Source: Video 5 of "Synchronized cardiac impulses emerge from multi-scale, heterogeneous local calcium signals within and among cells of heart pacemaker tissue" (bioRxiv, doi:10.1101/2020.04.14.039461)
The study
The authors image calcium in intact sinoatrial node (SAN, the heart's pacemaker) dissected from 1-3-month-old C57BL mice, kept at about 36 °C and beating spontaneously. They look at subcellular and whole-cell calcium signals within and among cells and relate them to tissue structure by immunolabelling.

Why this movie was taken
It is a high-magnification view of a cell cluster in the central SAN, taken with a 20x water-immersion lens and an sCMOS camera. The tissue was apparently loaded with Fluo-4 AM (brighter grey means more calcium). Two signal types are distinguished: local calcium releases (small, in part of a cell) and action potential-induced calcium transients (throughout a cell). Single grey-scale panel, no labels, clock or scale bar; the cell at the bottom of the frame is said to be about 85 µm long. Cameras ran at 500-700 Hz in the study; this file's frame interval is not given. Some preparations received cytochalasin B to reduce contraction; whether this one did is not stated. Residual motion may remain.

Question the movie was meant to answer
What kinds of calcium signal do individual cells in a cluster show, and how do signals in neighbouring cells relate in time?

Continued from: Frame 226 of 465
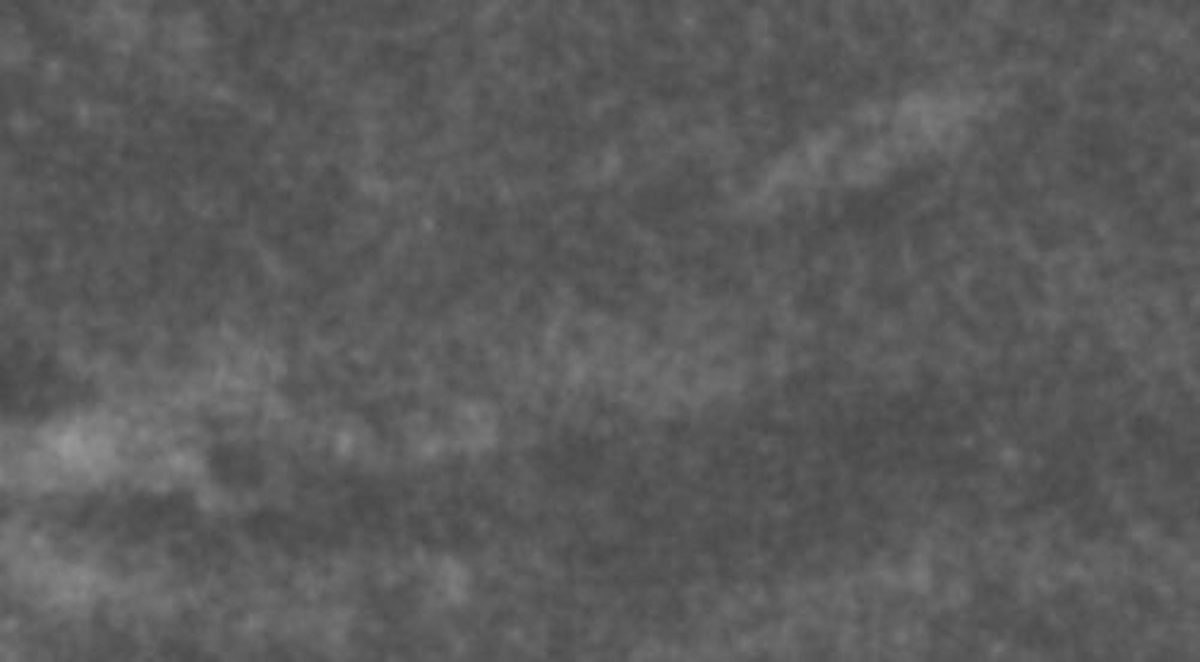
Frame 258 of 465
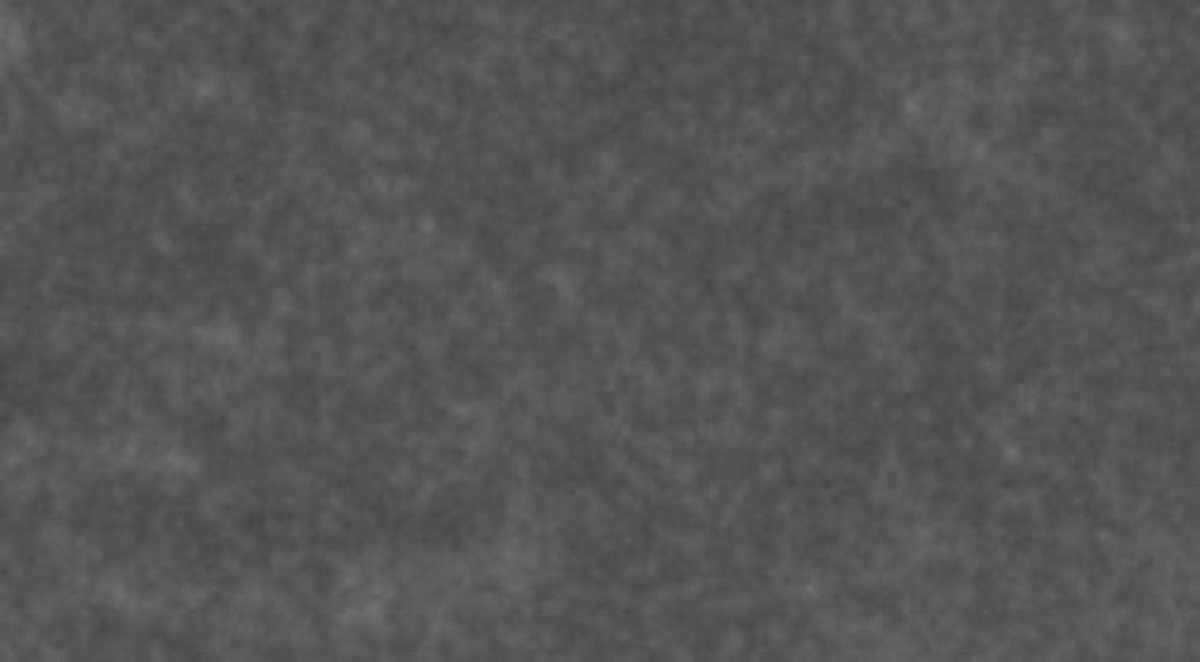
The cluster completes a third firing and recovery, with one exception to the familiar pattern: the upper-left cell, which released most calcium beforehand, stays dim during the shared transient, only about half as bright as after the first two upstrokes. The lower-left, upper-right and bottom cells are strongly lit by frame 231 at their usual strength, as is the cell at the far lower right, which rises within a frame or so of them. The timing of the large transients thus seems set by a shared action potential, while an early release can reduce the calcium left to release locally; the emptied store or refractory ryanodine receptors could explain this. The mid-cluster signal stays up to about frame 232 and then fades with its neighbours. Its final rise matches the out-of-focus glow, so a third cycle passes without a resolved transient.

Clearance by SERCA and the exchanger again ends last in the bottom cell's right part, set off by the same step at frame 247 and faint by frame 258. Rise to near-rest takes about 32 frames in the faster cells. If every camera frame was kept, beats 82-91 frames apart mean roughly 330-510 per minute, plausible for mouse pacemaker tissue.

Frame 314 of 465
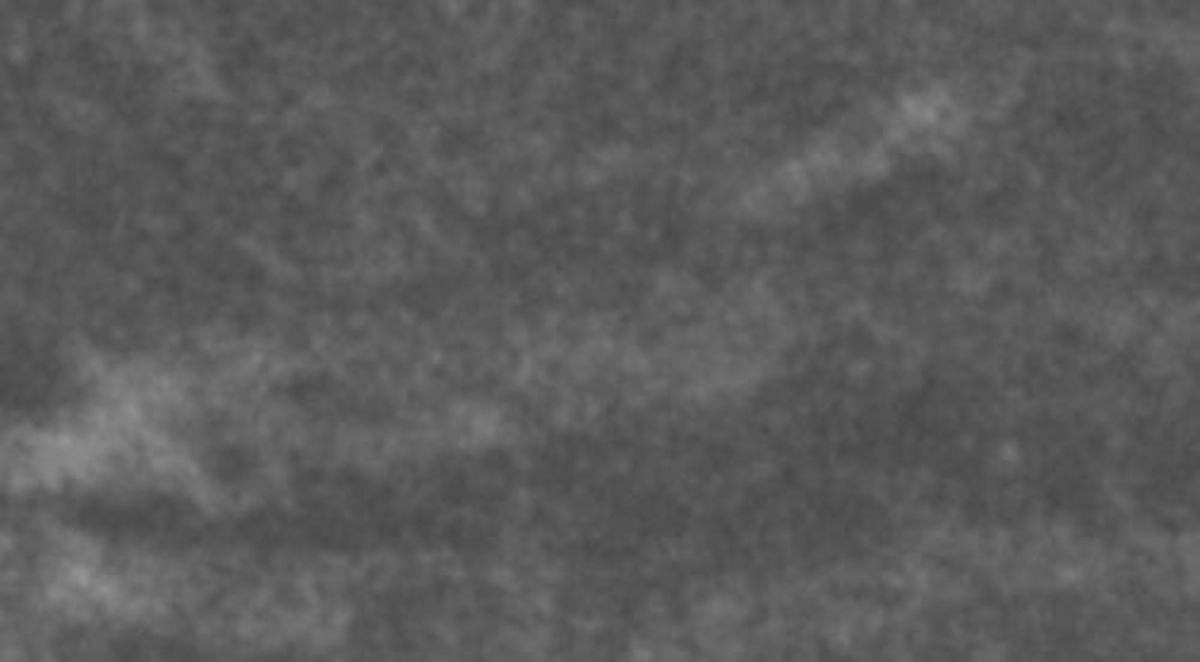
The cluster reaches a fourth beat after another cycle of about 88 frames, with local release rising in several cells before the large signals. After quiet through frame 277, faint activity appears by frames 281-286 near the upper-left cell's inner end, in the mid-cluster cell, at the bottom cell's left end and in the separate cell at the lower right. By frame 295 the upper-left cell has a distinct patch a little farther out and the mid-cluster cell a band. All persist to frame 305, so ryanodine receptor groups in several cells are probably active at once, possibly because stores refilled on the same schedule.

The lower-left and upper-right cells remain at rest until about frame 310, again without a precursor, then rise together to half height near frame 313; the bottom cell's left part follows by about a frame. The mid-cluster signal is broader but still weak, and its added brightness is no greater than the rise in out-of-focus tissue.

The faint patch near the upper-left cell's inner end barely changes from frame 258 to 277, so that resting brightness is more likely fixed background than residual calcium.

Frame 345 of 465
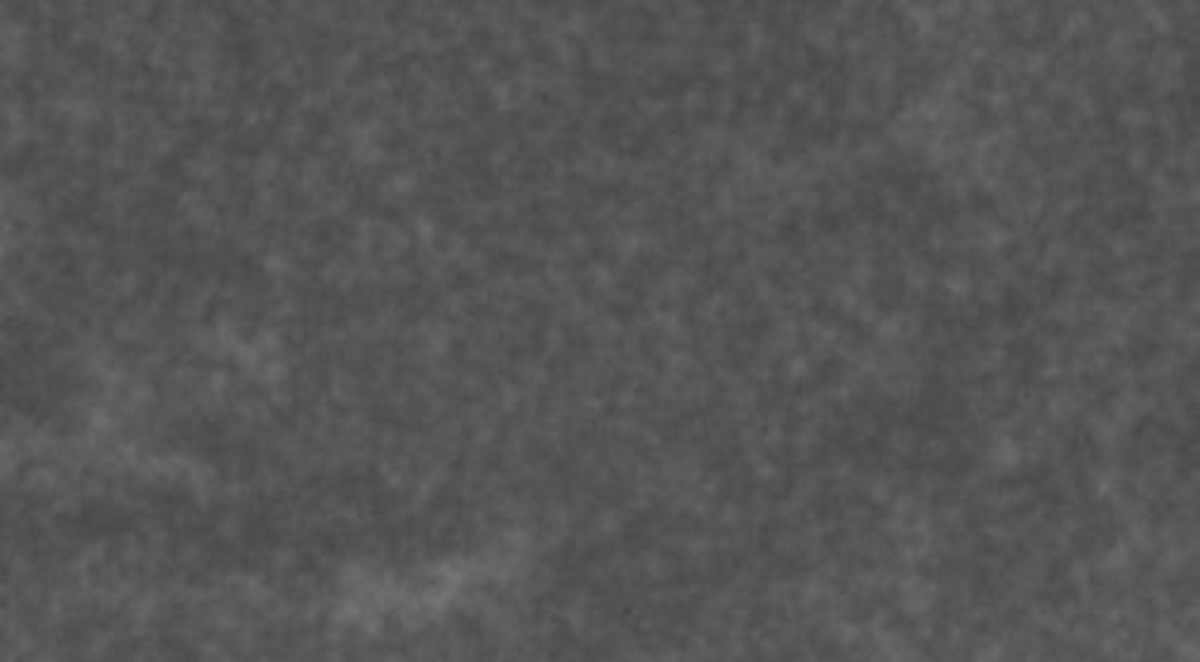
The cluster completes its fourth beat on the familiar schedule, and where calcium was released early the later transient is weaker. In the upper-left cell the outer part, which had stayed quiet, becomes brightly lit, while the inner part that had released stays much dimmer; the bottom cell's left end, also active early, reaches only about half its strength in the first two beats. The cells that had no early release reach their usual peaks. In other heart-cell work, renewed release depends on SERCA refilling the store and on ryanodine receptors recovering (PMC3836769), so local depletion or refractoriness probably explains the deficit.

The lower-left, upper-right and bottom cells are strongly lit by frame 319 and stay high to about 327; most of the fall comes between 329 and 340, probably as SERCA and the exchanger outpace the ending release. The bottom cell's right part strengthens to about frame 329, stands beyond the same step at 335-340, and is the clearest remnant at 345. The upper-left cell outlasts the lower-left one at frame 335.

The mid-cluster signal remains weak and diffuse through frame 324 alongside its neighbours' peaks, without a rise beyond the surrounding glow. No new release is evident by frame 345.

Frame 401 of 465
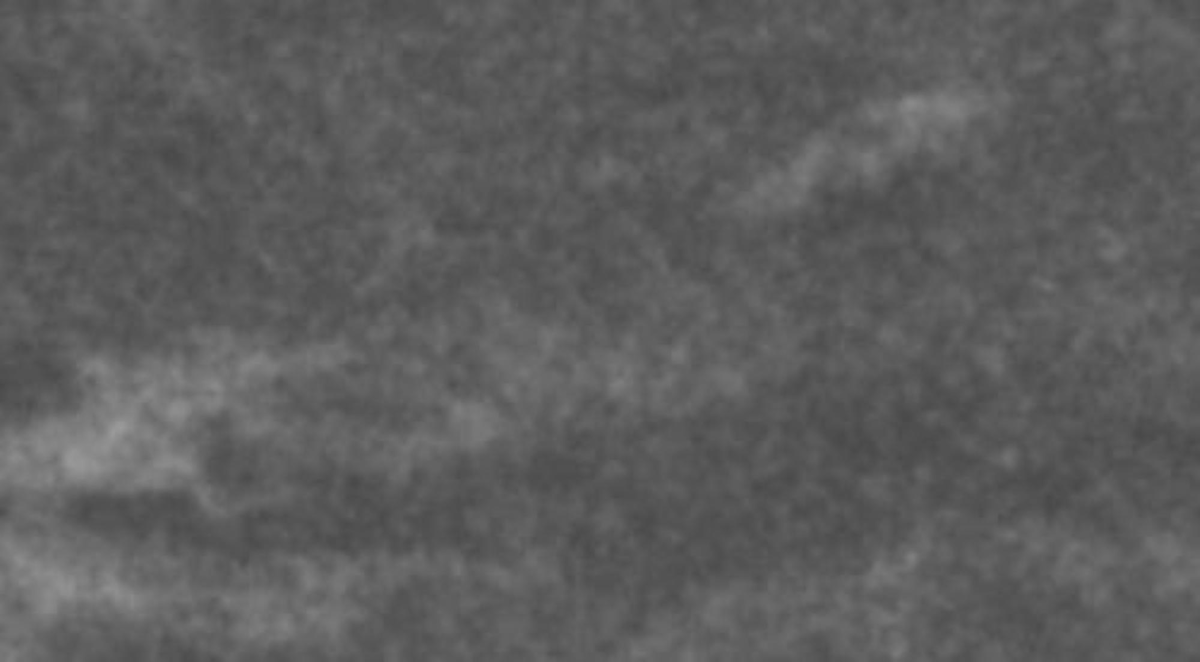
The cluster reaches a fifth beat about 86 frames after the fourth, and this time the upper-left cell shows no visible local release beforehand. The mid-cluster cell leads, as in the first beat: after quiet to about frame 373, a faint band appears there by frame 378 and persists past 392, joined by a patch in the lower-right cell, a small spot at the bottom cell's left end and, near frame 393, a spot at the end of the slender process.

The two left cells show nothing but the unchanging background patch at frame 392. From about frame 396-397 both rise abruptly, reaching half height near frame 400 together with the upper-right cell, while the bottom cell's left part follows by a frame or two. Without prior release the upper-left cell now behaves like its firing neighbours, brightening along its length at once.

So visible early release isn't needed in that cell for it to fire on schedule, and the lower-left and upper-right cells have lacked it all along. They were probably recruited by current from neighbours or by their own membrane clock, including HCN channels, although a brief or out-of-focus release could have been missed. The mid-cluster signal spreads but stays weak.

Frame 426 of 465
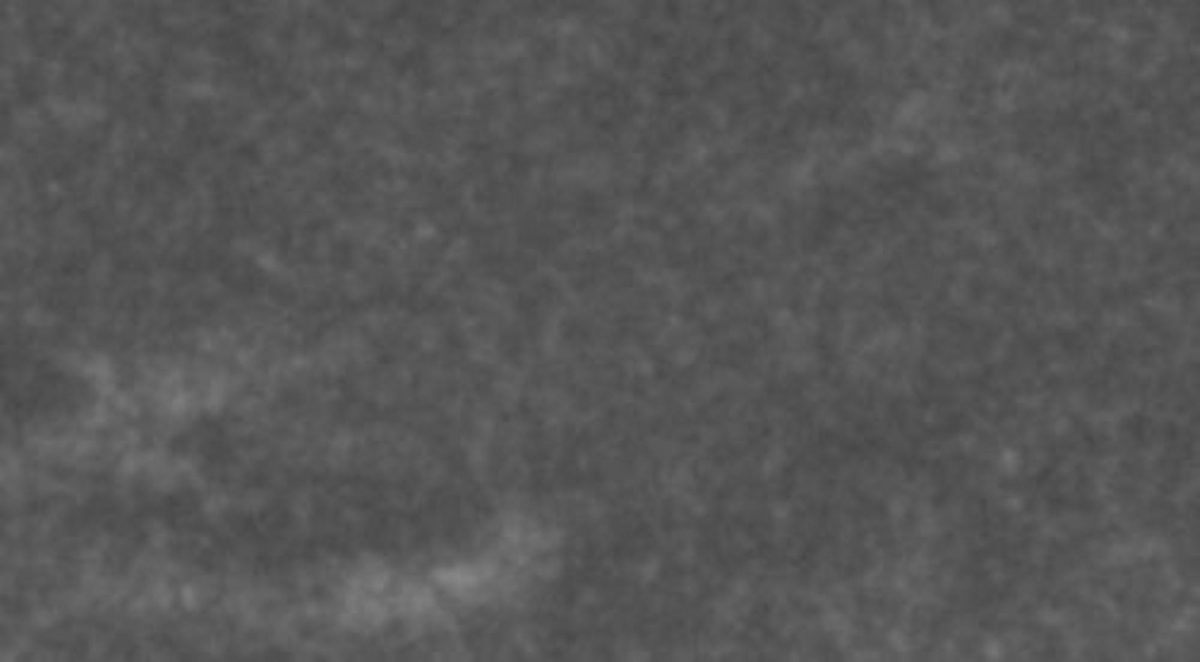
The cluster completes its fifth firing and most of its recovery. The upper-left cell, which showed no local release beforehand this time, produces its strongest and most uniform transient, lit over its whole visible extent at frames 405-409, whereas the lower-left and upper-right cells keep the strength they had in every beat. Across the beats, more early release in the upper-left cell goes with a smaller transient in the same places. This supports the action potential as the trigger for its cell-wide calcium, with the size limited by how much the local store and ryanodine receptors have left.

Clearance by SERCA and the exchanger probably dominates after frame 413. The left cells dim to about a fifth (lower) and a third (upper) of their peaks by frame 426, the lower one again falling ahead, and the upper-right cell fades mainly between 418 and 426. The bottom cell's left part leads at 405-413, its right part matches it by 418 and is the clearest remnant at 426. Five repeats make this a stable regional difference, or a second overlapping cell with its own timing.

The mid-cluster signal stays diffuse through the neighbours' peaks, then fades with them. No new release is evident.

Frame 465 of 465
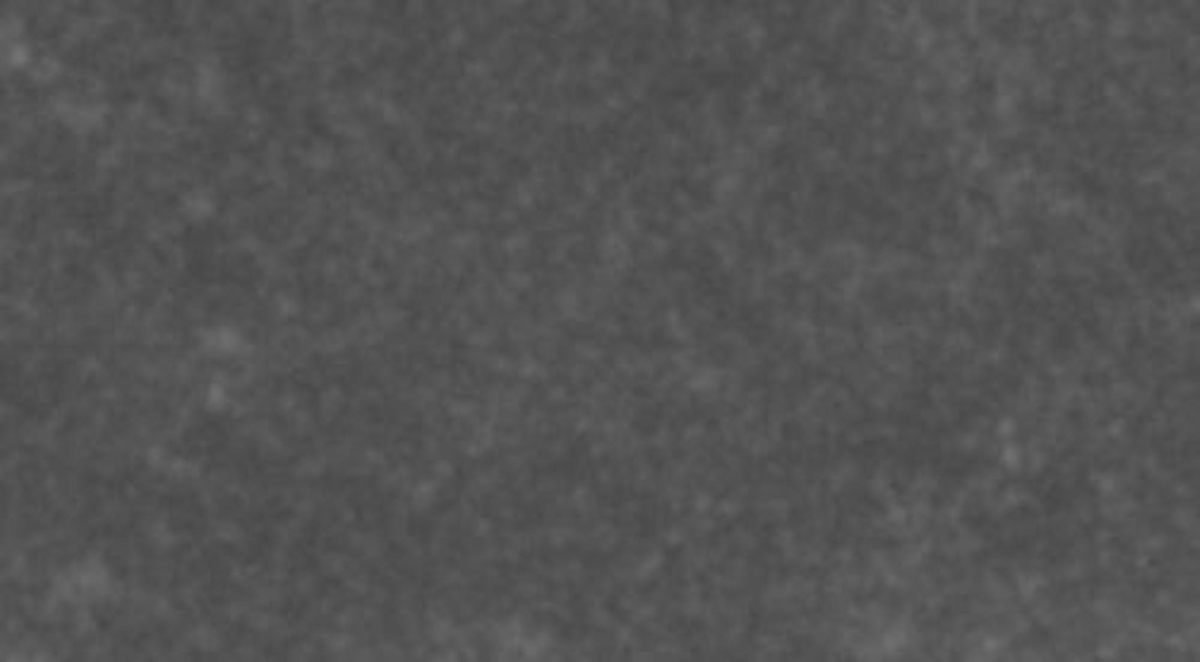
The cluster finishes its fifth recovery and rests in diastole as the movie ends, with SERCA and the exchanger probably having brought cytosolic calcium back to its floor. The bottom cell's right part is again the last clear remnant, faint at frame 433 and essentially gone by 439. No cell is outlined from frame 445 onward.

By frame 465 a patch near the bottom cell's left end has risen over the last several frames, and the mid-cluster cell is just beginning to brighten. A sixth beat would be due around frame 486, and local release has usually become visible some 20-30 frames ahead, so ryanodine receptors are probably starting to open. The spots near the upper-left cell's inner end are only the fixed background patch.

Across five beats, firing cells rise within a few frames of one another in much the same order, while local release varies in site and timing. Some cells release early without a clear transient, and others fire without visible early release. That fits weakly coupled cells with different calcium roles, but without voltage recording or perturbation, it doesn't show which cell or mechanism drives the beat.

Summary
Sinoatrial pacemaker cells combine membrane currents with calcium cycling. In other work, ryanodine receptors release calcium in diastole in small propagating wavelets, the sodium-calcium exchanger converts it to inward current (PMC11592670), and the resulting action potential recruits release throughout the cell.

This cluster began near diastole (frame 1) and fired five times, with upstrokes half complete near frames 53, 135, 225, 313 and 399, so 82-91 frames apart. Real time is unknown. Before each beat, calcium rose in parts of some cells, first in the mid-cluster, lower-right or upper-left cell, usually 20-30 frames ahead. The lower-left and upper-right cells then rose abruptly from rest within about a frame of each other, the bottom cell's left part followed by one or two frames, and its right part came last. Calcium stayed high for about a dozen frames, then fell, probably through SERCA uptake and exchanger extrusion, and was near diastolic 30-40 frames after the upstroke (frames 91, 173, 258, 345, 439). At frame 465 the next local releases were just starting.

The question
The movie shows two kinds of signal, divided partly between cells. The mid-cluster and lower-right cells show early local release in every cycle (frames 22-49, 107-131, 196-221, 284-308, 374-397) and no resolved transient; their later rise is no larger than the out-of-focus glow. The lower-left and upper-right cells show abrupt cell-wide transients (frames 53-59, 135-142, 226-231, 314-319, 399-405) with little or no visible release of their own beforehand. The upper-left cell, and in places the bottom cell, show both. Local release therefore precedes firing of adjacent cells in all five beats, and the firing cells are nearly synchronous, mostly within one to three frames. The movie doesn't show whether local release causes the firing or whether gap junctions carry the coupling. Overlap, out-of-focus light and unknown frame timing limit finer comparisons; contraction and clipped brightness do not appear to explain the pattern.

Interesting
First, the cells that release early are mostly not the cells that fire abruptly. In a computer model, weakly coupled cells with only local releases can together drive an excitable neighbour that has no rhythm of its own (PMC9780451), and this order is what that would look like. The order is well supported, the causation is not. Voltage imaging with calcium imaging, or silencing the mid-cluster cell, would test it.

Second, early release in the upper-left cell came at the expense of its transient. With the largest release (frames 199-217) it gave no upstroke at frame 226; with none, its transient was the strongest (frames 401-409); at frame 319 only the part that had stayed quiet lit brightly. The bottom cell's left end showed the same trade-off, while neighbours without early release stayed constant. Local store depletion or refractory ryanodine receptors would explain it. The relation is strong but rests on five beats. Imaging store calcium directly, over many more beats, would separate these.

Third, the bottom cell's right part lagged and cleared last in all five beats, often beyond an abrupt step (frames 155, 247, 335-340). This could mean regional differences in release or SERCA, or a second overlapping cell. The delay is well supported, its cause uncertain. Confocal z-stacks with membrane dye, then SERCA and ryanodine receptor staining, would separate these.

